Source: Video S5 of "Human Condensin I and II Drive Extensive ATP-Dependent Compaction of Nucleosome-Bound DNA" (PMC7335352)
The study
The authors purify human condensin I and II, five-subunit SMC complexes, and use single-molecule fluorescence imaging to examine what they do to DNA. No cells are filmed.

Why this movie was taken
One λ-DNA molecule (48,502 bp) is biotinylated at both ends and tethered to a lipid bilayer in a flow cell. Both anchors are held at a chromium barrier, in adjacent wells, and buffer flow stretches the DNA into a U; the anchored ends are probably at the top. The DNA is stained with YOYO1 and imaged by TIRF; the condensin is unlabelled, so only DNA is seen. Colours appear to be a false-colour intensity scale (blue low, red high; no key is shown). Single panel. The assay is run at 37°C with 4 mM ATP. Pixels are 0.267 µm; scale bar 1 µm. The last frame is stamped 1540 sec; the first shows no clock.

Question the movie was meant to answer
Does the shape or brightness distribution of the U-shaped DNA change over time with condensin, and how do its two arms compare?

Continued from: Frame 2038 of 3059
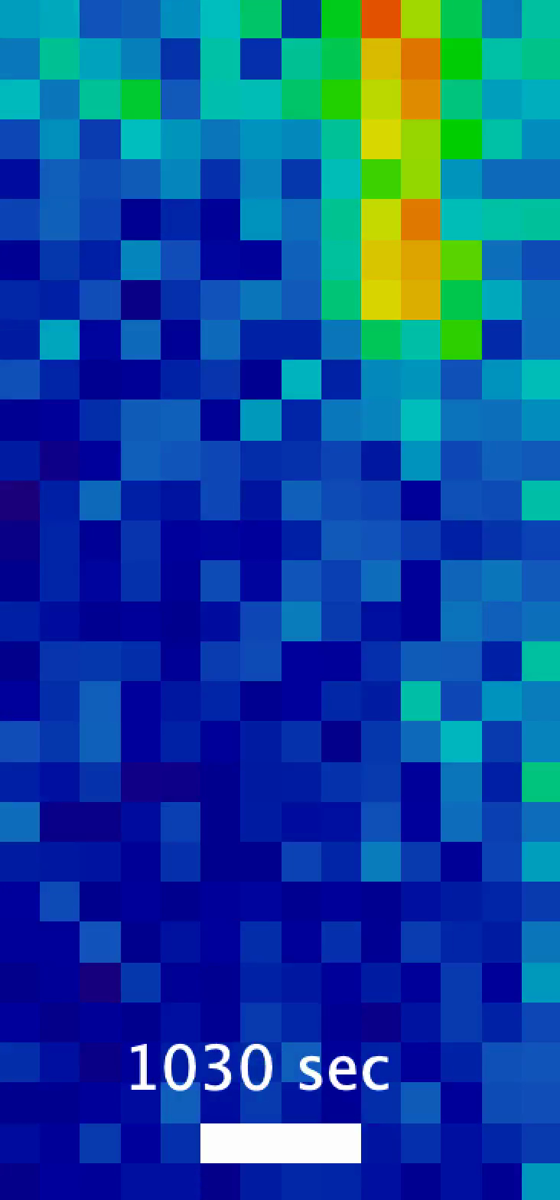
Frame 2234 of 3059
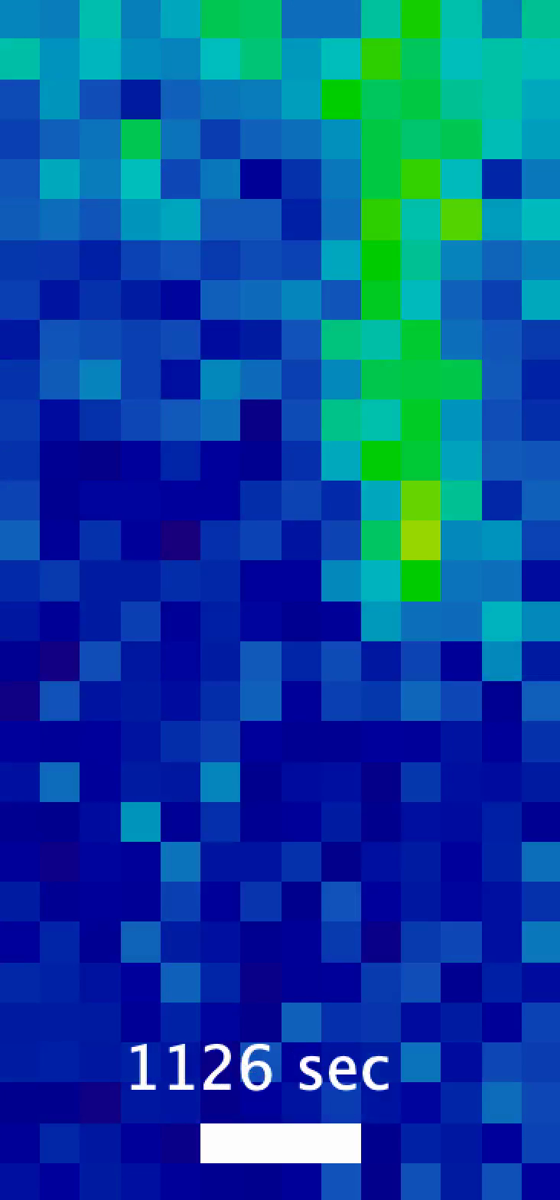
The compacted DNA first tightens once more, then comes undone. Its bend lies about 1–1.6 µm from the barrier through 1060 sec, often with two dense regions. By 1072–1078 sec it has gathered into one bright cluster within about 0.5 µm of the barrier. From 1080 sec it lengthens almost steadily, reaching about 2 µm by 1110 sec and about 2.8 µm at 1126 sec, while YOYO1 signal thins from a cluster into a fairly even stem.

Extension and thinning together fit real unpacking: condensin loops or bridges probably slip or let go under flow drag. At roughly 0.05 µm/s, release is several times slower than the collapse at 824–832 sec, suggesting several contacts yielding in turn rather than one knot opening. Faint DNA at the edge of the field reaches far downstream at 1068, 1078 and 1092 sec, so this is not simply flow resuming.

The compaction was therefore long-lived, lasting about 4 minutes, but reversible. Total signal within view is little changed, which makes major DNA loss less likely, though one released end cannot be excluded. The arms remain merged.

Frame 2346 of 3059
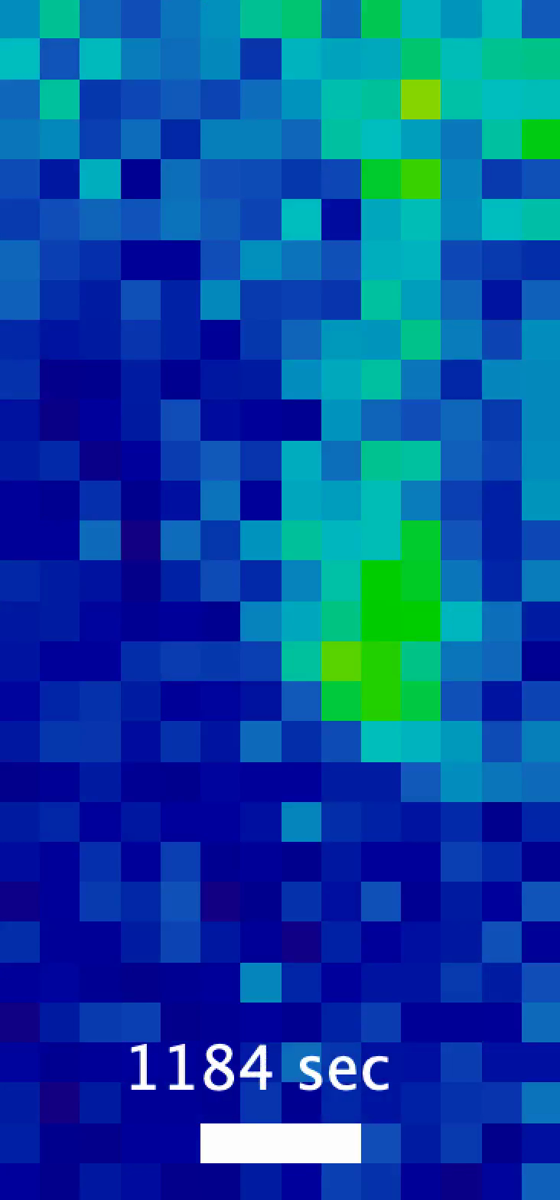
The DNA finishes paying out and recovers nearly the length it had before the collapse. Its bend moves from about 2.8 µm to about 3.6 µm from the barrier by 1136 sec, draws back to roughly 3 µm at 1142–1144 sec, then stays mostly between 3.2 and 3.8 µm through 1184 sec. That is within about 0.3 µm of its length just before 824 sec, though short of the 4 µm or more of the first minutes. Neighbouring DNA reaches slightly less far too, so a small change in flow or position may account for part of the deficit.

At 1142–1144 sec YOYO1 signal concentrates into a cluster about 1 µm long just upstream of the bend. By 1148–1152 sec it has thinned and the bend has moved out again. Condensin may have regathered low-tension slack and lost it to drag, but recoil would look the same, and the whole stem brightens at that moment, so the DNA probably also came closer to the surface. Moderate density remains near the bend at 1184 sec, below a dimmer stem, but the arms are still not separable.

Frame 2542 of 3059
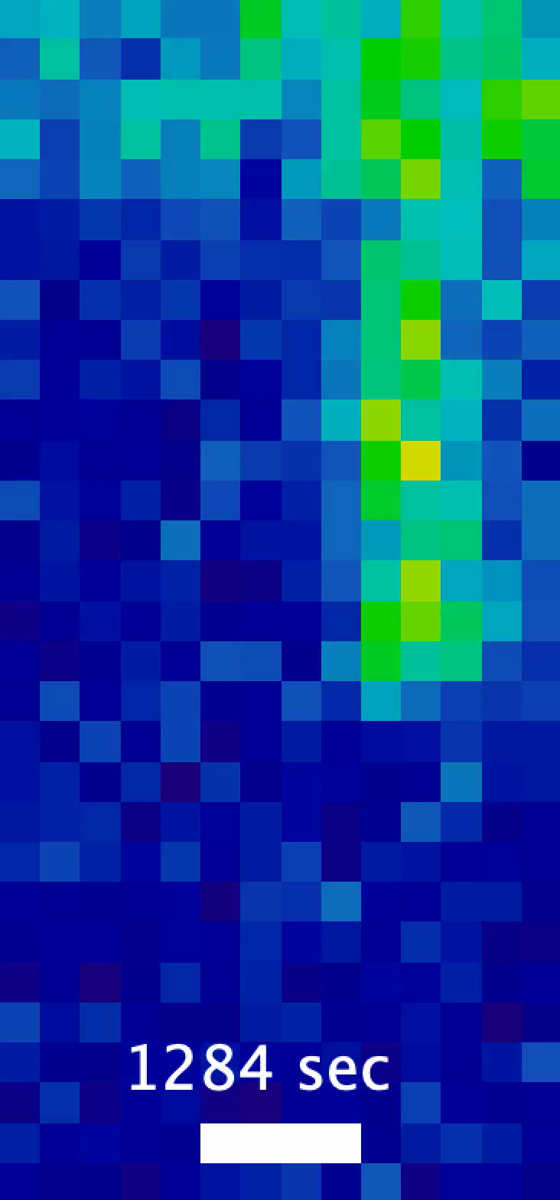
The DNA repeatedly packs signal into its downstream half and loses it again, with little shortening. At 1202 and 1208 sec the stem is very bright, densest over about the last 1.5 µm, but between and after these moments it is dim. Dense regions return near 1212–1220, 1232–1234, 1254 and 1272 sec and weaken in the intervening seconds, so they are separate episodes rather than one lasting cluster. The bend draws in by only about 0.2–0.5 µm when the tip is dense, and it averages about 3.4 µm from the barrier throughout.

Condensin may be bridging or looping low-tension slack here, with contacts slipping before they can haul the bend upstream as they did at 824–832 sec. Because each episode lasts only seconds, recoil of slack DNA explains them equally well, and recurrence alone does not argue for a motor. The upstream stem often brightens together with the bend, so DNA riding closer to the surface contributes. The arms remain merged, so which one supplies the DNA is still unknown.

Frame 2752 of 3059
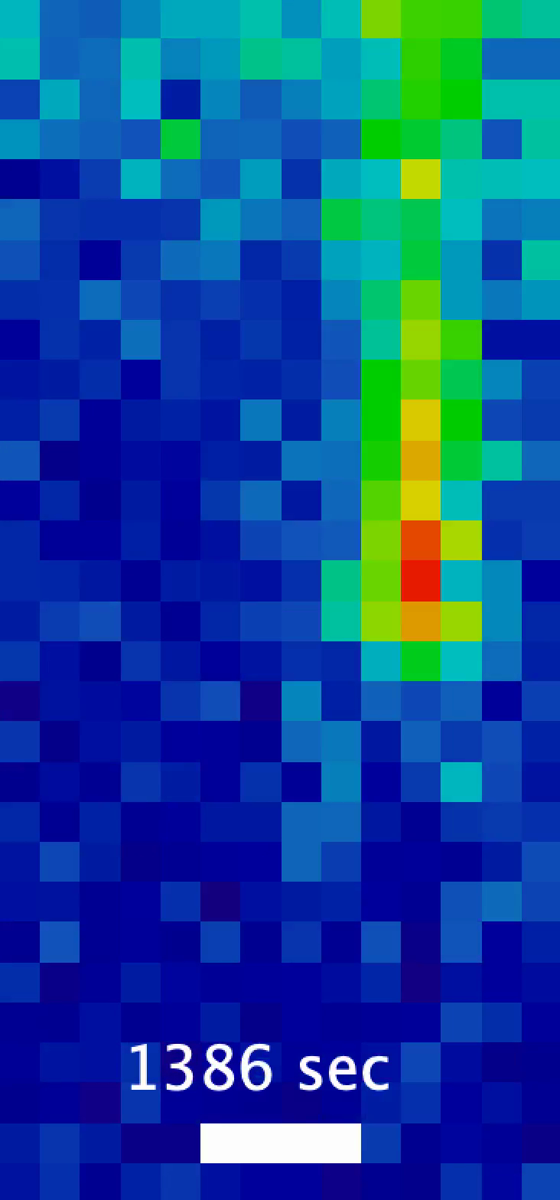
The DNA repeatedly concentrates near the bend without being hauled upstream, so there is again no net compaction. From scattered patches at 1298 sec, YOYO1 signal builds along the whole stem at 1318 sec and is densest over the last 1 µm or so. It stays strongest there at 1334 and 1354 sec, while the bend remains within about 0.3–0.5 µm of its 1284 sec position. Condensin may be bridging or looping this low-tension DNA too weakly to overcome drag, but slack recoiling in the flow fits as well.

At 1372 sec the downstream third nearly fades while the stem keeps its length, and by 1386 sec it is bright again. The bend, farthest from the anchors, can probably swing out of the TIRF field most easily, so this need not be unpacking. By 1386 sec density rises gradually toward the bend, as the expected fall in tension alone could produce. The stem stays narrow, with its two arms still inseparable.

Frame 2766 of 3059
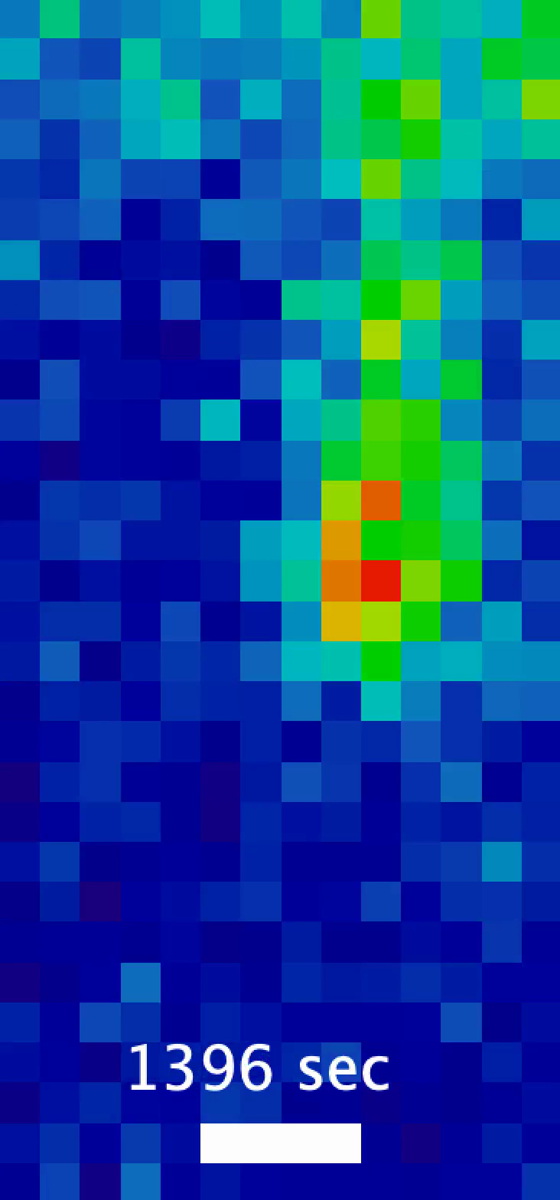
The DNA packs densely near its bend, seems to lose the cluster, and has it again within seconds, all without shortening, so this is not a new compaction event. At 1390 sec YOYO1 signal is concentrated in a cluster about 1 µm long just upstream of the bend. Two seconds later that cluster is gone and the upstream stem is dimmer too, yet the bend stays within about one pixel (0.3 µm) of its earlier distance from the barrier. Because the stem gains neither length nor brightness to account for the lost cluster, the DNA probably moved away from the surface rather than unpacking.

By 1396 sec signal near the bend is almost as dense as before, though slightly broader, over about 1 µm. So fast a return supports a cluster that stayed packed while it left and re-entered the TIRF field, although slack DNA billowing in the flow remains possible. No clear gap separates two arms in the broader region, so their contributions remain unreadable.

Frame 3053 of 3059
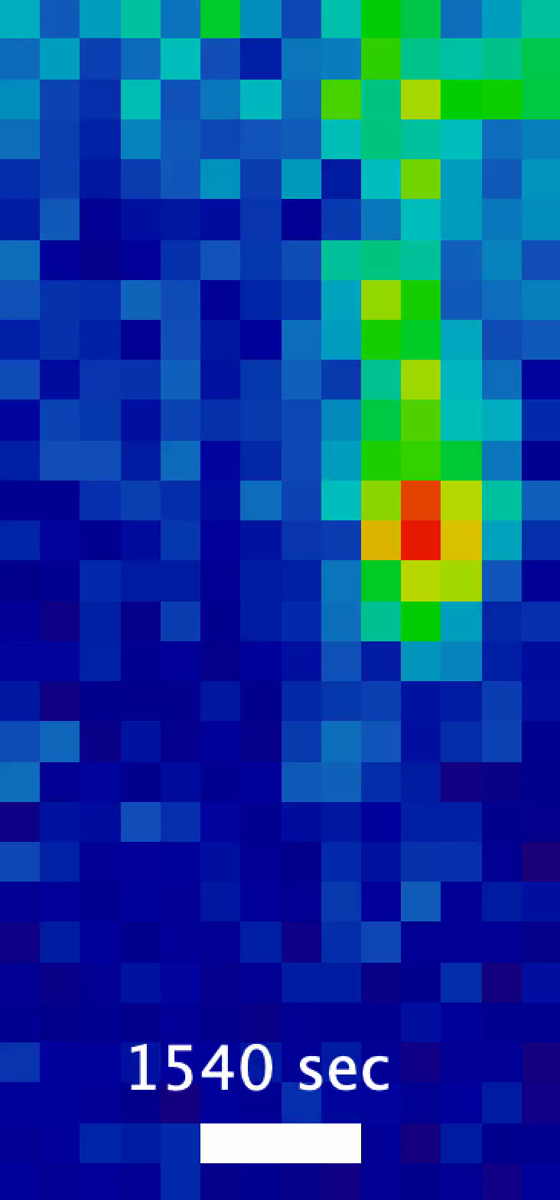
The DNA ends the movie modestly shorter and dense near its bend, but still extended, so condensin, if it is acting here, has gathered some slack without hauling the molecule to the barrier. The bend reaches farthest, about 4 µm from the barrier, in dim frames near 1426 sec and then lies mostly at 3.2–3.5 µm through about 1505 sec. From about 1510 sec it stays near 3 µm, roughly 0.3 µm shorter, for the last 30 seconds. YOYO1 signal near the bend flickers throughout: it is strong at 1434, 1464, 1498 and 1526 sec, weak at 1440, 1470 and 1502 sec, and compact again, under 1 µm long, at 1540 sec.

A small loop or set of bridges could hold this slight shortening, which outlasts the flicker; recoil or a small change in flow remains possible.

Across the movie, only the collapse beginning at 824 sec shortened the DNA strongly and for minutes, and it reversed; the contractions at 174 and 424 sec lasted only seconds. The arms never clearly separate again after the first minute, so their later contributions stay unreadable.

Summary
A flow-stretched U of λ-DNA carries least tension at its bend, where condensin, using ATP, could most easily reel or bridge slack. For 42 sec two equally bright arms, about 1.4 µm apart, meet about 4 µm from the barrier. At 44–54 sec a dense cluster forms at the bend, and the point where the arms join climbs about 2.5 µm in some 20 sec, leaving one stem that never clearly reopens. Near 146 sec the stem jumps about 0.6 µm sideways, onto the line of the right arm's base.

Until 824 sec YOYO1 signal near the bend flickers within seconds, with two brief contractions, to about 2.5 µm from the barrier at 174 sec and 2.7 µm at 424 sec. The bend then retreats from 3.7 to 1.8 µm by 832 sec and about 0.5 µm by 866 sec. The DNA stays within about 2 µm of the barrier, tightening again near 914, 955 and 1075 sec, until about 1080 sec. It then pays out, to 2.8 µm at 1126 sec and about 3.5 µm by 1136–1184 sec, nearly its pre-collapse length. It ends about 3 µm from the barrier with a dense bend.

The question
Mostly. Shape and brightness distribution clearly change: the open U (frame 1) becomes one stem (by frame 386), mass gathers near the bend (frames 680, 1611 and 3053), and the DNA collapses (frames 1611–1653) and re-extends (frames 2038–2346). Condensin-driven looping or bridging is plausible, but the protein is unlabelled and there is no condensin-free or ATP-free control, so the cause is unproven.

The arms can be compared only in the first minute. They are equally bright, within about 5%, and the junction climbs midway between their bases, so both probably shorten alike. That fits a symmetric, two-sided event, which is how the study classes Video S5, but bridges zipping two equal arms would give the same geometry. After merging, neither arm can be measured. Brightness near the bend rises and falls with the rest of the stem, probably partly with distance from the surface, so it is not a direct measure of DNA amount.

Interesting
1. *The arms merge as a cluster forms at the bend.* Both arms together feed in at very roughly 1 kb/s, similar to loop extrusion elsewhere (PMC7793625), so the stem may be an extruded loop whose base has moved near the barrier. In the study's Video S6 the U also stays open until a bright cluster forms, and in its labelled-condensin movie (S3) the condensin ends nearest the barrier with DNA trailing downstream. Moderate confidence. Test: label the anchors and condensin, and repeat with ATPase-dead complex.

2. *Collapse is abrupt; release is slower.* The bend retreats about 2 µm in 8 seconds, holds for about 4 minutes, then returns at roughly 0.05 µm/s. Several contacts may close together, then yield in turn. The brief recoils at 174 and 424 sec were as fast, so duration, not speed, sets the collapse apart. Confidence is high in the kinetics, low in the mechanism. Test: titrate condensin, count labelled complexes, and vary flow.

3. *Two dense regions coexist while the DNA is compact.* Between the tightest moments from about 880 to 1060 sec, signal lies at the barrier and at the bend. Two clusters, or a loop base with a loop hanging from it, would fit. Moderate confidence that there are two regions, low in what they are. Test: see whether labelled condensin sits at one region or both.

